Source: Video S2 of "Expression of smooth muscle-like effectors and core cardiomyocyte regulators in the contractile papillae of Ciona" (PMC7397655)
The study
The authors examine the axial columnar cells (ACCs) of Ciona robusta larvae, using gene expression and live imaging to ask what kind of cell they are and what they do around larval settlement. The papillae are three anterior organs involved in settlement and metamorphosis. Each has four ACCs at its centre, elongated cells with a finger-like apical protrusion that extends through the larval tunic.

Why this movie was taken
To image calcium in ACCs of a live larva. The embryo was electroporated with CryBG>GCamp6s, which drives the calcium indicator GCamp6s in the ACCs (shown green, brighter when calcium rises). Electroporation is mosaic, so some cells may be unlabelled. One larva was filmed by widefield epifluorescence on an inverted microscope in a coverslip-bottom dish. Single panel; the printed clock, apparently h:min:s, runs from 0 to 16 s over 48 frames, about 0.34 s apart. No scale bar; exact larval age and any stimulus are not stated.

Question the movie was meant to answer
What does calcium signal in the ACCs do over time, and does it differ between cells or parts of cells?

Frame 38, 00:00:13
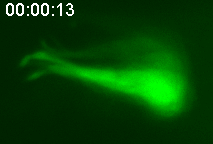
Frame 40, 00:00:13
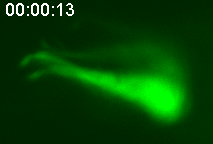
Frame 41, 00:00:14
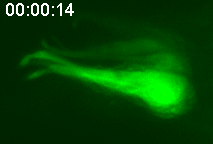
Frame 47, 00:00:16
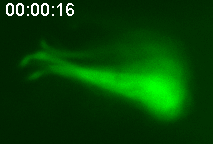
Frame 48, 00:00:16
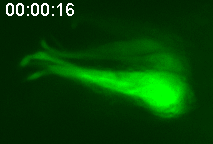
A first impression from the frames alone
A weakly labelled ACC fires a large calcium pulse that starts at its exposed tip and fades toward the cell body. Seen: the protrusion is slightly brighter at frame 41, more than twice its resting level near frame 45, and still raised at frame 48. The adjoining process brightens slightly later, and little of the rise reaches the faint bodies. The focus is similar in the sharp rests at frames 29-37, where this protrusion stays dim, so refocusing does not explain the rise. The bright bundle's protrusions do not join in. Inference: calcium enters or is released near the apical end, so the exposed protrusion could act as a sensory compartment whose signal weakens before the soma. A tip-to-base direction inside one ACC goes beyond what the background states. The lag is only about one frame, so the direction is less certain than the pulse.

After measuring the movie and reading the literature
Calcium pulse appears first at one cell's tip
In one sea-squirt larva, one faintly labelled cell of the adhesive papilla shows a calcium pulse that appears at its finger-like tip about one frame before its neck and is not detected in the cell bodies, but the only other large pulse in the movie does not start at the tip, and the paper already marks both pulses.

First, what is missing or against. There is one larva and two large pulses, and only one of the two is tip-first. After focus correction the second pulse (frame 12) shows its neck at full height while its tip is at 0.80 of peak, with nothing clear at frame 11. There is no calcium-insensitive reference, stimulus, channel block or second calcium movie, so neither cause nor sensory function can be tested here.

The reported pulse itself is real. A dim protrusion stays within about 15% of rest for 40 frames, then reaches 1.38, 1.59, 1.87 and 2.21 times rest at frames 42-45, and is still 1.66 at frame 48. The movie wobbles in focus and the peak frame is off-focus, but frames 42, 43, 46 and 48 are as sharp as the earlier rest frames, and the rise survives removal of image-wide focus changes. Neighbouring protrusions do not rise.

In this one event the tip comes first. At frame 42 the tip is at 30-37% of its peak, the next segment at 11-20%, and the rest of the neck at 16% or less, whichever path width, path position, registration, focus correction or reference peak is used. None of the 40 earlier frames shows a comparable tip-minus-neck difference. The lag to a point about 6.5 um away is 0.42 s at 20% of peak, shrinking to about 0.2 s at half-peak. Between the tip and the adjacent segment the half-peak lag includes zero, and that segment has caught up by frame 43 if frame 46 is the reference. So this is a local start followed by a fast rise of the neck, and a slow indicator in a thin tip remains a rival.

The signal falls from 1.35 dF/F0 at the tip to 0.12 about 15 um away, and the faint bodies show no increase in focus-matched frames. Overlapping haze, and a process not traced to one body, mean a weak body response could be hidden.

The source paper already has the pulse. Fig. 5a puts an arrow on this process at 15 s, and the legend describes transients in apical protrusions of different cells. It suggests a sensory role and mentions undirected 'Ca2+ waves'. Its plot pools all protrusions. Apical-to-basal calcium signals are known elsewhere, for example in ear support cells. What remains is a small addition: in one cell, one time, the exposed tip led by about a frame.

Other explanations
1. Refocus or the tip bending into focus (about 3%). For: focus jitters throughout, and frames 44, 45, 47 are off-focus. Against: matched frames 42, 43, 46, 48 are raised, matched earlier frames are not, the pulse survives focus regression, and the tip centroid moves about 1 px or less.
2. Near-simultaneous rise, with the thin tip reporting sooner because of surface-to-volume ratio, buffering or indicator kinetics (about 17%). For: lag about one frame; the next bin catches up by frame 43; the second pulse has no tip lead. Against: the first three bins have nearly equal peak rises (37, 35, 36), yet the tip is at 0.30 and the next two at about 0.10 at frame 42.
3. A body response hidden by haze, depth or larger volume (about 50%, compatible with a tip-first start). For: bodies overlap in blur, their brightness swings up to about 30% with focus, the process was not traced to one body. Against: no positive change at matched frames 42, 46, 48.
4. Splice, saturation or display scaling (<2%): tip well below 255, background constant at 35, no shared brightening.
5. Not an ACC (low): CryBG marks ACCs according to the paper (Fig. 1); identity accepted, not tested.

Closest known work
Nearest: PMC7397655 (source, opened): same pulse, same process, apical location, sensory suggestion. Left as new: the one-frame tip lead, the fade with distance, and the second pulse lacking a tip lead.
Nearest of the same kind: PMC8455828 (opened in part): GCaMP5 calcium starting at the apical end of cochlear and vestibular support cells and moving basally at about 25 um/s. Same: apical start. Differs: mouse ear cells, ATP-evoked or spontaneous. My figure here is roughly 15 um/s at the 20% level only.
PMC12176390 (opened in part): Ciona papilla GCaMP8 rise on touch, reduced by Galpha-q knockdown; whole papilla, not subcellular.
PMC10962819 (opened in part): ACCs not innervated, chemosensory and contractile properties suggested; no ACC calcium imaging in passages read.
PMC10497037 and PMC13671656 (opened in part): papilla neuron genes and patterning; no ACC calcium dynamics found.
PMC12005359 (abstract in search only): separate knob and soma calcium in vomeronasal neurons.
Wakai et al. 2021, PMC7935053: not in the open collection, so unchecked and potentially relevant.

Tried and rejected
Focus as cause: matched frames and focus regression, rejected. Drift: shifts under 1 px; order also holds unregistered. Saturation, splices, shared brightening: not found at the tip. Tip-first as a general rule: tested on the second pulse and not supported. In the first report I set that pulse aside as unresolved because frame 11 is blurred; after focus correction it counts against. Its tip bin partly overlaps the bright upper protrusion, so its order is itself uncertain. Single-frame flickers of the bright upper tip (frames 5 and 10) are focus-sensitive and not counted as pulses. Silent body: not accepted as proven. A check opened an irrelevant paper.

